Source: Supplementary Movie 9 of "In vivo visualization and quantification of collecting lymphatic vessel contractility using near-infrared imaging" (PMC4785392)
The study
The authors surgically expose the collecting lymphatic vessel in the flank skin of deeply anaesthetised mice, infuse a near-infrared tracer into the inguinal lymph node upstream, and film the vessel to measure its diameter, fluorescence and contractile activity.

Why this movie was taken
It is one of the tests of a drug applied directly onto the exposed vessel. One tracer-filled vessel is filmed in a single panel on a stereomicroscope at 63x magnification; the mouse strain is not stated for this movie. The grey signal is near-infrared fluorescence of P20D680, a PEG-based lymphatic tracer carried inside the vessel, so it shows the lumen and not the wall. At 2 min on the printed clock, 40 µL of 60 µmol/L prostaglandin F2α is added on top of the vessel; filming continues to 6 min. Playback is 20x normal speed; many file frames appear to be repeats. Scale bar 200 µm.

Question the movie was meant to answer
What does the vessel do before and after prostaglandin F2α is added, and does its behaviour differ between the two periods?

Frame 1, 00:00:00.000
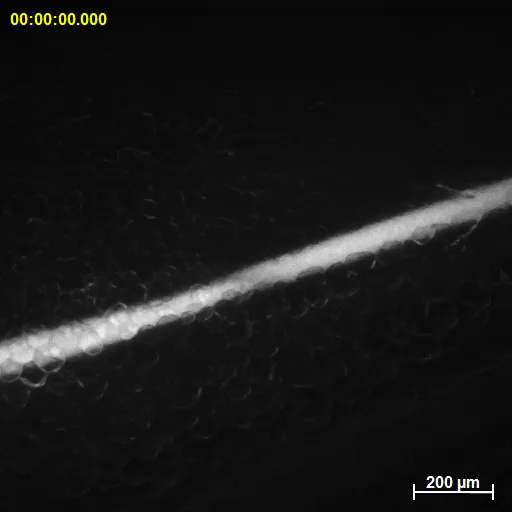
The vessel is a collecting lymphatic, a muscular pipe that drains lymph from the inguinal node through the flank skin. In such vessels, lymphatic muscle cells wrap an endothelial tube and fire spontaneous action potentials. Calcium entry makes each segment squeeze, and one-way valves turn the squeezes into forward flow. Endothelial nitric oxide and prostanoids tune the muscle's rate and tone. Prostaglandin F2α, due at 2 min, would be expected to act on Gq-coupled FP receptors and release calcium in the muscle. That could change pumping frequency, strength or resting tone, so these first two minutes are the vessel's own baseline.

At this moment the lumen is open and filled: P20D680 forms an unbroken column, roughly 50 to 80 µm wide, with little sign of tracer spilling into the tissue, so the wall is holding it in. The lumen narrows gently near mid-vessel, which could be a valve site, a local contraction or fixed anatomy; one frame cannot decide. The rounded cells about 50 µm across that crowd the vessel are probably adipocytes of the skin fat, their rims lit by scattered tracer light. Those lying over it make the lumen look mottled, so that texture is not lymph structure. Whether the vessel is pumping is not yet known.

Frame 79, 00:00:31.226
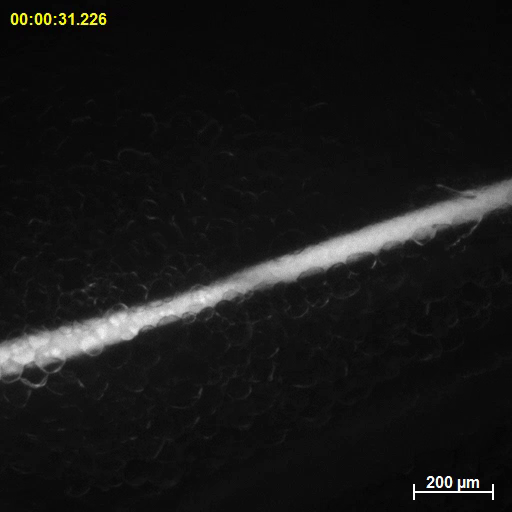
The vessel stays quiet and full through its first half-minute of baseline. The fat-covered stretch holds a width of about 68 µm and the segment beyond the mid-vessel narrowing about 61 µm, each steady to within about a micrometre from one 0.8-second step to the next, so neither a strong squeeze nor a shallow twitch occurs. In other mouse collecting lymphatics a phasic contraction lasts a second or more, long enough to have shown here. The muscle is therefore not firing contractions in this stretch, perhaps because anaesthesia or surgical exposure depresses its pacemaking.

The mid-vessel narrowing persists, which argues against a passing contraction and favours fixed anatomy, a valve region or steady local tone. P20D680 brightness in the lumen holds steady and no haze spreads around the vessel, so the wall is still retaining it. The adipocyte rims look crisper only because the image is sharper. Any tightening after prostaglandin F2α would therefore start from an open, relaxed-looking lumen.

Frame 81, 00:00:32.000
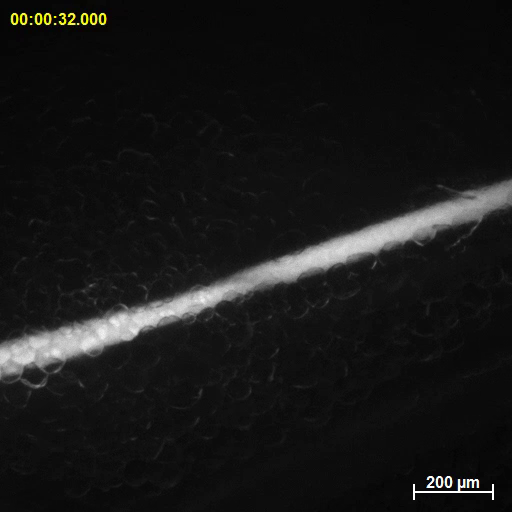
The vessel remains between contractions, or is not contracting at all: over these 0.8 seconds neither edge of the P20D680 column moves inward, and the mid-vessel narrowing neither deepens nor relaxes. The interval is short enough to catch part of a phasic squeeze, which in other mouse collecting lymphatics lasts a second or two. The lymphatic muscle in this stretch therefore produced no visible shortening at this moment, though slower pacing with longer pauses remains possible.

The adipocytes against the wall also hold their places, so the vessel is not tugging on them, and neither breathing nor tissue drift is shifting it noticeably. That stability helps, because a later inward movement of the lumen edge could be credited to the muscle. The side free of overlapping fat cells should be the more reliable edge for judging small diameter changes.

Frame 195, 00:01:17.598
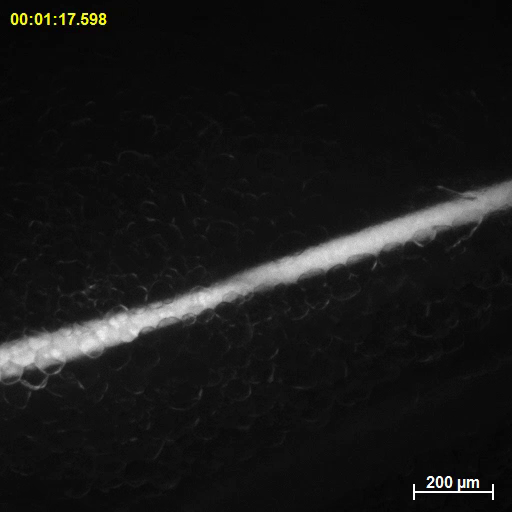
The vessel remains open, filled and without contraction for another 45 seconds, so its baseline is now quiet for well over a minute. At every 0.8-second step the P20D680 column keeps the same width to within about a micrometre, and no segment pinches or empties, so even rare or shallow twitches are unlikely to have escaped. The lymphatic muscle is holding a steady diameter while its pacemaking is silent, perhaps through anaesthesia, exposure or too little filling pressure to stretch the wall. In isolated mouse vessels pressure speeds the slow depolarisation between beats (PMC12425481), so a poorly stretched wall would fire seldom.

The unchanged mid-vessel narrowing further weakens the idea of a passing contraction. Steady tracer brightness does not mean lymph is stationary, because inflow of equally labelled lymph from the node would look the same. It does show that the imaging light is barely bleaching the tracer. The wall still shows no obvious leak.

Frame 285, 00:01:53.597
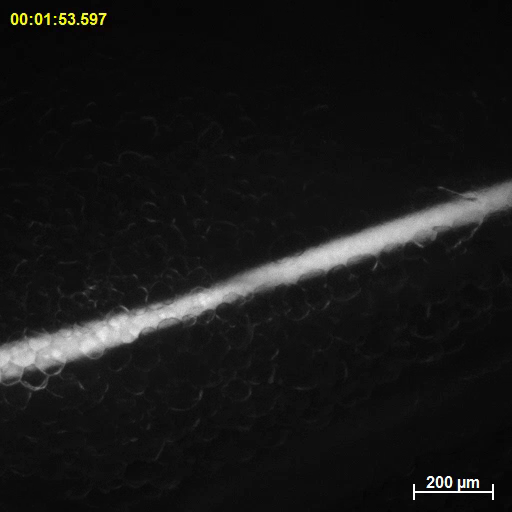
The vessel reaches the end of its baseline still open and filled, about six seconds before prostaglandin F2α is due, and it has not contracted once. The fat-covered stretch has stayed at about 68 µm and the segment beyond the mid-vessel narrowing at about 61 µm, varying by no more than a micrometre or so. Slight differences along the edges do not build in one direction, and small focus shifts could account for them.

The lymphatic muscle is therefore quiescent, holding a stable diameter without phasic pumping. The adipocytes still lie against the same stretches of wall, and no tracer haze gathers around them, so there is no sign of a leak. This gives the drug test a useful starting point: the lumen has room to narrow, and either sustained tightening or newly started rhythmic squeezing should stand out. Added fluid alone could shift focus or position, so a drug effect would need a real change in lumen width.

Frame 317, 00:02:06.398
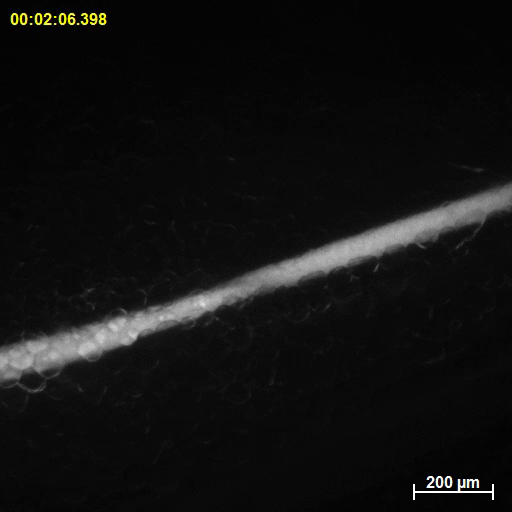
The vessel has just met prostaglandin F2α and has not yet responded: the lumen is still open and continuous, and its width is within a micrometre or two of baseline along both the fat-covered stretch and the segment beyond the mid-vessel narrowing. The lumen blurs and dims abruptly as the drop lands at 2 min, then its edges and the overlying adipocytes sharpen again. The fat-cell rims fade along with the P20D680 column, so the added liquid and a focus change explain the dimming better than tracer loss. A vehicle drop in the study's companion movie produces the same sudden blur.

The column looks slightly slimmer only because it is dimmer. FP receptors can release muscle calcium within seconds in other tissues, but the drug must first diffuse through the fluid and fat to reach the muscle, so a quiet first six seconds does not argue against an effect. No segment pinches shut or empties, so phasic pumping has not started. Progressive narrowing in stable focus would support constriction.

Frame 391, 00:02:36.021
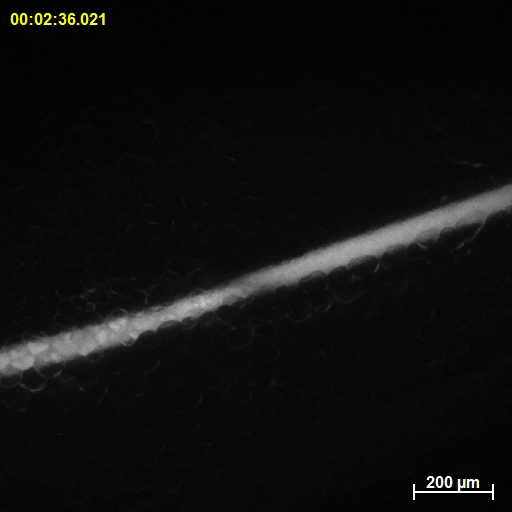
The vessel begins its first squeeze about 35 seconds after prostaglandin F2α arrives. Before it, the wall tightens slowly: over roughly the last 15 to 20 seconds the fat-covered stretch slims from about 67 to 64 µm, a small change that could be early tone. Then, within less than a second, both the fat-covered stretch and the segment beyond the mid-vessel narrowing draw in together, to about 59 and 57 µm. Adipocytes at the lower border, previously lit through by tracer beneath them, are now dark inside with only their rims showing. Because these cells barely move and stay reasonably sharp, the wall has pulled inward rather than the image drifting.

The lymphatic muscle is therefore shortening, plausibly through FP-receptor calcium release and added calcium entry. The delay could reflect the drug diffusing to the muscle. The narrowing is still modest and the lumen stays continuous. One narrowed view cannot separate a phasic squeeze from sustained constriction: re-widening within seconds would indicate pumping, while persistence would indicate raised tone.

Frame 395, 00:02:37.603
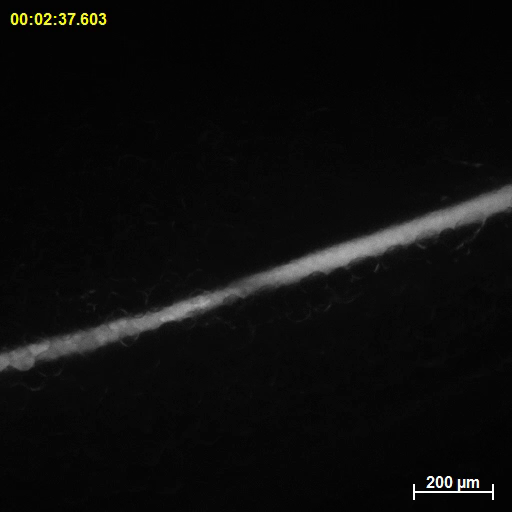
The lymphatic muscle keeps shortening, and the vessel tightens further within 1.6 seconds. The P20D680 column narrows progressively, from about 59 to 44 µm along the fat-covered stretch, and the segment beyond the mid-vessel narrowing slims less, from about 57 to 50 µm. Adipocyte outlines hold their places while the lumen edges retreat from them, so this is inward wall movement rather than drift. It also strengthens the earlier reading of active constriction.

Both segments shorten together, which suggests shared activation: probably electrical coupling between muscle cells through gap junctions, the drug reaching both stretches, or both. The fading fat-cell rims fit a thinner tracer column lighting them less, though a slight focus change could add to this. Some lymph must have been displaced, but its direction cannot be seen, and the lumen stays continuous.

The fast closure would suit a phasic squeeze or the onset of drug-driven tonic constriction; no re-widening is visible yet to separate them.

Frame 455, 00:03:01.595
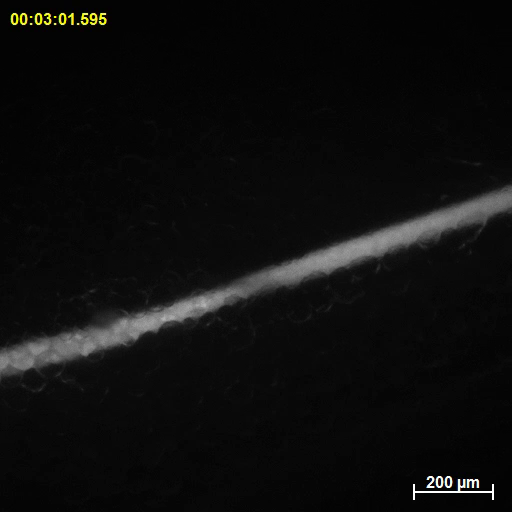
The vessel relaxes again, so the squeeze that began about 35 seconds after prostaglandin F2α was transient. The fat-covered stretch is tightest, about 40 µm, at 2:39.2, then widens steadily to about 60 µm by 3:00. Lymphatic muscle has probably lowered its calcium by pumping it back into stores and out of the cell, letting lymph pressure reopen the lumen. The squeeze was one continuous event lasting nearly ten seconds at half depth, long for a phasic beat.

Refilling also shows lymph moving. In the segment beyond the mid-vessel narrowing, faint unevenness in the P20D680 column drifts toward the narrowing at about 14 µm/s, slowing to about 5 µm/s, and texture in the fat-covered stretch near the narrowing moves the same way, while the surrounding adipocytes stay still. The vessel therefore refills at least partly from the far side across the narrowing. Whether that is the nodal side is not shown, so it could be forward flow or backflow.

The lumen stops about 8 µm short of its resting width, and adipocytes along the lower border remain dark, so some added tone persists. At 3:01.6 both segments are just starting to draw in again. A small blurred glow now lies beside the upper wall. It could be a local tracer leak or out-of-focus material; whether it spreads should help tell.

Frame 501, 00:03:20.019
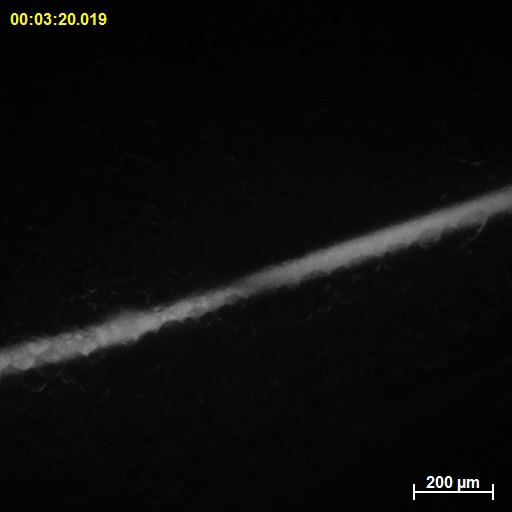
The vessel squeezes again and reopens, about 26 seconds after the first squeeze began, so after prostaglandin F2α the muscle is now contracting repeatedly, which the baseline never showed. Between 3:01.6 and 3:04.8 the P20D680 column along the fat-covered stretch collapses from nearly 60 to 35 µm, deeper than the first squeeze. It stays tight at 3:07.2, then widens in stages through 3:16.8. Fast shortening with slow refilling suits a phasic beat prolonged by FP-receptor calcium signalling, though that link is inferred.

The segment beyond the mid-vessel narrowing tightens too but already reopens at 3:07.2, while the fat-covered stretch is still closed. This staggered recovery favours the narrowing being a boundary between pumping units, perhaps a valve; leaflets are not resolved. Tracer texture in the far segment again drifts toward the narrowing during refilling. The fat-covered stretch ends about 3 µm slimmer than before this squeeze and about 10 µm below its resting width, so tone is building up or filling is becoming less complete.

The blurred glow I flagged as a possible leak shifts between the two walls and over the lumen, so it is more likely loose material drifting in the fluid above.

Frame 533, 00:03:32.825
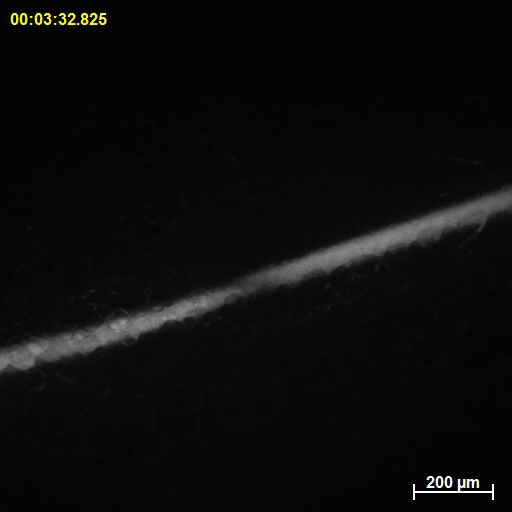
The vessel fires a third squeeze, so the lymphatic muscle is now pumping repeatedly after prostaglandin F2α, about 18 seconds after the second squeeze began. Both segments draw in within 1.6 seconds of 3:20.0. The P20D680 column along the fat-covered stretch falls from about 57 to 33 µm by 3:24, then refills slowly through 3:32.8. This again fits rapid calcium-driven shortening followed by slower calcium removal and passive filling.

The segment beyond the mid-vessel narrowing begins to reopen first, as it did last time, while the lumen at the narrowing stays thin and faint. Repetition strengthens the idea of two pumping units meeting at a valve or tight neck. During refilling, tracer texture in the far segment again drifts toward the neck, at about 5 to 8 µm/s. The fat-covered stretch has reached only about 51 µm by 3:32.8 and is still filling, so incomplete relaxation, added tone or both keep it below its earlier widths.

The blurred glow crosses the lumen again and disappears by 3:26.4 without leaving a haze, further weakening the leak reading.

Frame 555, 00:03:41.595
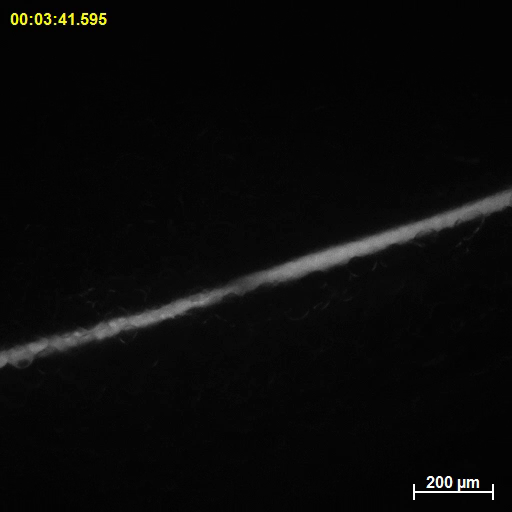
The vessel fires a fourth squeeze, about 19 seconds after the third began, so the pacemaking now looks fairly regular at roughly three beats a minute. The fat-covered stretch fills a little more, to about 54 µm, from 3:32.8 to 3:39.2, still well short of its 68 µm resting width. This is a diastolic pause in which the muscle probably depolarises slowly toward threshold, as recorded in other mouse lymphatic muscle (PMC12425481).

Shortening is first visible at 3:40.0 in both segments, further advanced beyond the mid-vessel narrowing than in the fat-covered stretch. By 3:41.6 the P20D680 column has shrunk to about 35 µm along the fat-covered stretch and 38 µm beyond the narrowing. The first inward movement falls in the same 0.8-second step everywhere, so the far segment seems to close faster rather than start first. Contraction waves in lymphatics travel at about 10 mm/s (PMC12148206) and would cross this view in little more than a tenth of a second, so the starting point cannot be read. The dim neck brightens briefly as both sides tighten, so tracer is probably being pushed into it. Adipocytes at the lower border darken inside again as the lumen withdraws from beneath them.

The drifting glow had not gone for good: it crosses the fat-covered stretch at 3:34.4 and is gone by 3:36.0, so that brief bulge was not the wall.

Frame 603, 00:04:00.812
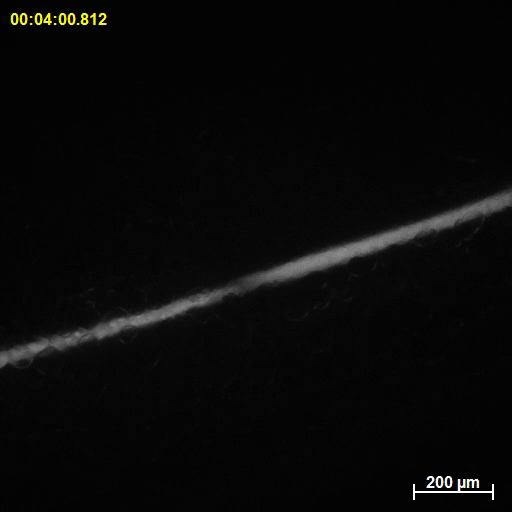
The lymphatic muscle completes its fourth squeeze, refills and fires a fifth, so pumping after prostaglandin F2α is now rhythmic. The fat-covered stretch is tightest among these views at 3:44.8, reopens through 3:48.0 and 3:51.2, and reaches its fullest at 3:54.4 to 3:57.6. By 4:00.8 both segments are tight again. The last three beat intervals are about 18 to 19 seconds, which fits a pacemaker depolarising to threshold at a steady rate, probably driven by FP-receptor signalling.

The P20D680 column along the fat-covered stretch falls from about 52 to 31 µm. If the lumen is round, that would remove about two-thirds of the local cross-section, a substantial stroke.

Refilling is not complete. The fat-covered stretch now rests near 52 µm against 68 µm before the drug, and part of the row of adipocytes at its lower border that was lit from beneath at rest stays dark. The segment beyond the narrowing loses less, about 54 against 61 µm. The muscle therefore combines phasic beats with a sustained rise in tone, strongest along the fat-covered stretch. The refilled lumen is also much dimmer than before the first squeeze. Tracer was steady through the baseline, so pumping is probably replacing labelled lymph with paler lymph, though a thinner column adds to the loss.

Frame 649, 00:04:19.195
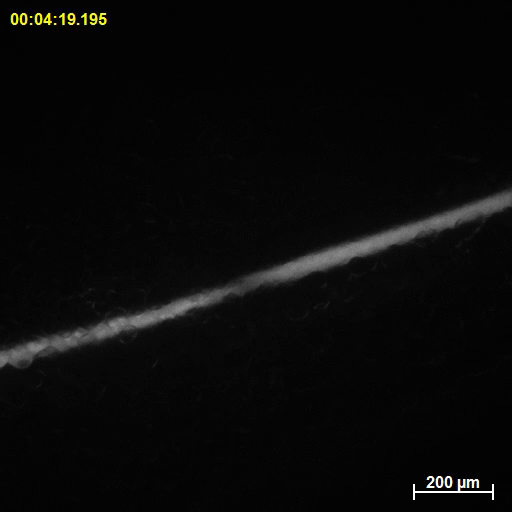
The lymphatic muscle finishes its fifth squeeze, lets the vessel refill and starts a sixth about 20 seconds after the fifth began, so the pacing after prostaglandin F2α remains steady. The fat-covered stretch is tightest near 4:03 to 4:04, reopens through 4:09.6 and levels off near 50 µm from 4:12.8 to 4:16.0. Both segments are narrowing again by 4:19.2. Shortening therefore takes four to five seconds, while refilling takes at least twice as long. The plateau lies about a quarter below the 68 µm resting width, so a tonic component persists between beats even though the vessel opens enough to fill.

The segment beyond the mid-vessel narrowing again widens first, clearly by 4:06.4. The narrowing itself stays thin and faint throughout refilling, but P20D680 fills it more evenly at 4:19.2, just as the segments tighten, and it did the same at the start of the previous squeeze. That would fit a valve or tight neck that lymph crosses when the squeeze raises pressure on one side and that then closes to limit backflow, although no leaflets are resolved. A change in the neck's shape or focus could look similar, and the direction of lymph crossing the neck is not resolved.

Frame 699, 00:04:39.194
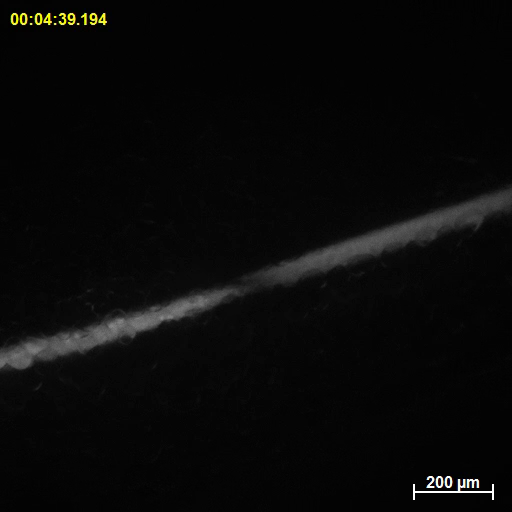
The lymphatic muscle completes its sixth squeeze, then relaxes and rests in diastole. The fat-covered stretch is tightest among these views at 4:22.4, about 28 µm wide, and swells back to about 48 µm by 4:32.0. Both segments then stay open to 4:39.2, with the fat-covered stretch still about a quarter narrower than before prostaglandin F2α. The squeezes have deepened as resting width has fallen, which fits added tone beneath strong phasic beats. The seventh squeeze has not begun 20 seconds after the sixth, so the pause is at the long end of earlier intervals, too little to show that the drive is fading.

The segment beyond the mid-vessel narrowing again widens early, while the neck, brighter for a moment as the squeeze began, is already faint at 4:22.4 and stays so through filling. That fits lymph crossing a valve only early in the squeeze, or simply a neck that thins.

The far segment ends wider yet dimmer than in the squeeze, and dimmer than in earlier diastoles. Inflow of less-labelled lymph, a flatter lumen or a focus change could explain this. A soft bulge before the neck at 4:25.6 is gone by 4:28.8; it resembles the drifting material seen earlier.

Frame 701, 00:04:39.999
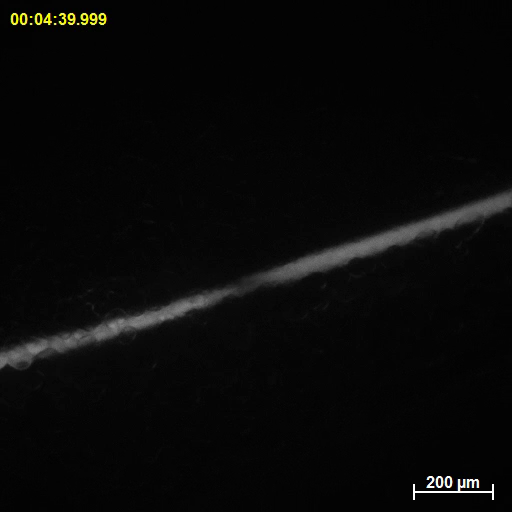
The lymphatic muscle fires its seventh squeeze, about 21 seconds after the sixth was first seen, so the long pause was ordinary diastole and the drive after prostaglandin F2α shows no fading. Within 0.8 seconds both edges of the P20D680 column move inward, from about 54 to 41 µm beyond the mid-vessel narrowing and from about 49 to 37 µm along the fat-covered stretch. Adipocytes at the lower border again darken inside while staying in place, confirming that the wall moved.

Both segments shorten within the same interval across more than a millimetre, which suits the roughly 10 mm/s spread of contraction waves through coupled lymphatic muscle (PMC12148206); the starting point cannot be resolved.

The far segment brightens as it narrows, so a flatter lumen becoming rounder and deeper, or a focus change, probably contributes to its diastolic dimness. Paler lymph is not excluded, because its resting brightness has also fallen from beat to beat. The neck begins to brighten slightly as the squeeze starts, as in earlier beats, so lymph may again be entering it.

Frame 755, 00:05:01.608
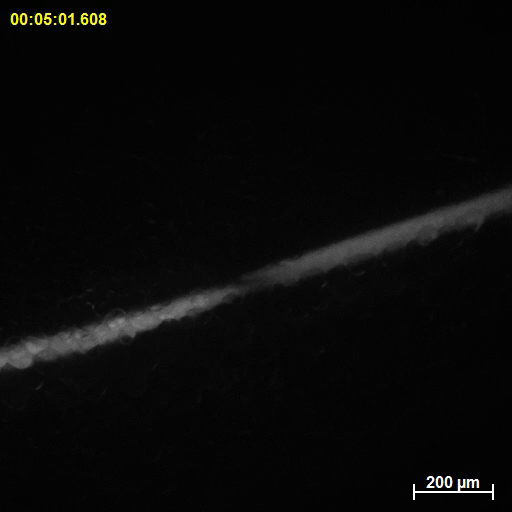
The lymphatic muscle completes its seventh squeeze and rests in diastole, with pumping strength preserved more than two and a half minutes after prostaglandin F2α. The fat-covered stretch is tightest among these views at 4:43.2, about 29 µm, still narrow at 4:47.2, and mostly reopened by 4:51.2. It then levels off near 50 µm through 5:01.6. Its resting width is no longer falling, so the added tone seems to have reached a steady level about a quarter below baseline.

No eighth squeeze is clear almost 22 seconds after the seventh was first seen. Successive intervals had already lengthened slightly, from about 18 to 21 seconds, so pacing may be easing as the drug dilutes or its receptors desensitise, though ordinary variation could do the same.

The far segment again grows wider and dimmer as it refills. A round lumen should brighten as it deepens, so a relaxed wall lying flatter remains plausible, though focus or paler incoming lymph could contribute. The neck brightened briefly as the squeeze got under way and is faint again by 4:47.2, the same sequence as in earlier beats and compatible with lymph crossing a valve or tight neck early in the squeeze.

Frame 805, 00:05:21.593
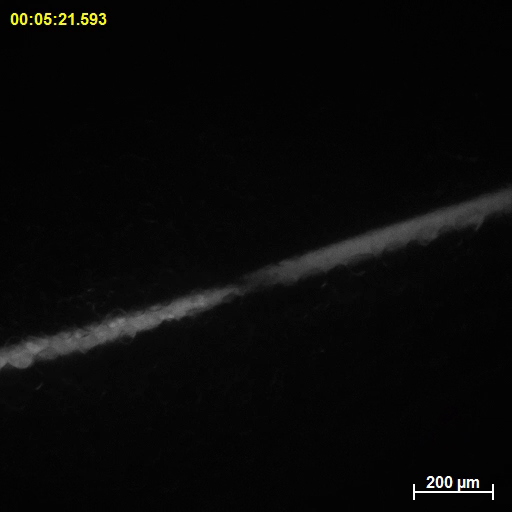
The lymphatic muscle fires an eighth squeeze, and the vessel then returns to diastole. This beat starts at about 5:02, some 22 seconds after the seventh, and is the longest step in a series of intervals that has crept up from about 18 seconds. That supports a mild slowing, probably from drug dilution or clearance, or receptor desensitisation, though the change is small.

The stroke has not weakened: the P20D680 column along the fat-covered stretch shrinks from about 50 to 28 µm, stays tight at 5:08.8, is partly open by 5:12.0 and has levelled off near 48 µm by 5:18.4, close to its recent resting width but well below baseline. A pacemaker that slows while the beat stays strong suggests that the drive to threshold is easing before the contractile machinery does.

The far segment again brightens when narrow, reopens first and dims as it widens. The neck looks more continuous at 5:04.8 and darkens by 5:08.8, as in earlier beats, which supports lymph crossing a valve or tight neck early in each squeeze. By 5:21.6 the fat-covered stretch is still at its resting width, so no ninth squeeze has begun.

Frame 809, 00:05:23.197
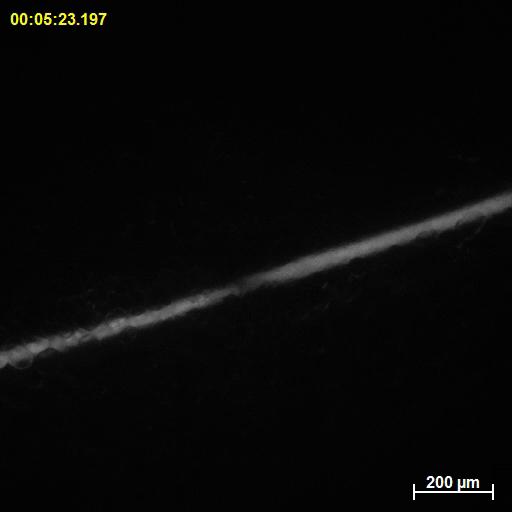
The lymphatic muscle fires a ninth squeeze, 20 seconds after the eighth began. The interval has shortened again after the 22-second pause, so any slowing from drug loss or desensitisation is slight and may be ordinary variation. The pacemaker still reaches threshold readily more than three minutes after prostaglandin F2α.

Both segments narrow within 0.8 seconds and tighten further by 5:23.2, the P20D680 column falling from about 49 to 32 µm along the fat-covered stretch and 54 to 36 µm beyond the neck. At 5:22.4, the outermost adipocyte at the lower border is still largely lit; by 5:23.2 only its rim remains. That cell bulges over the lower edge and darkens late, but the lumen beneath that end begins to narrow in the same step as the lumen nearer the neck, so no spread in either direction can be read. At the roughly 10 mm/s known for lymphatic contraction waves (PMC12148206), crossing this whole view would take little more than a tenth of a second.

The dim zone just beyond the neck shortens and brightens as the squeeze deepens, compatible with lymph moving into it or with local reshaping.

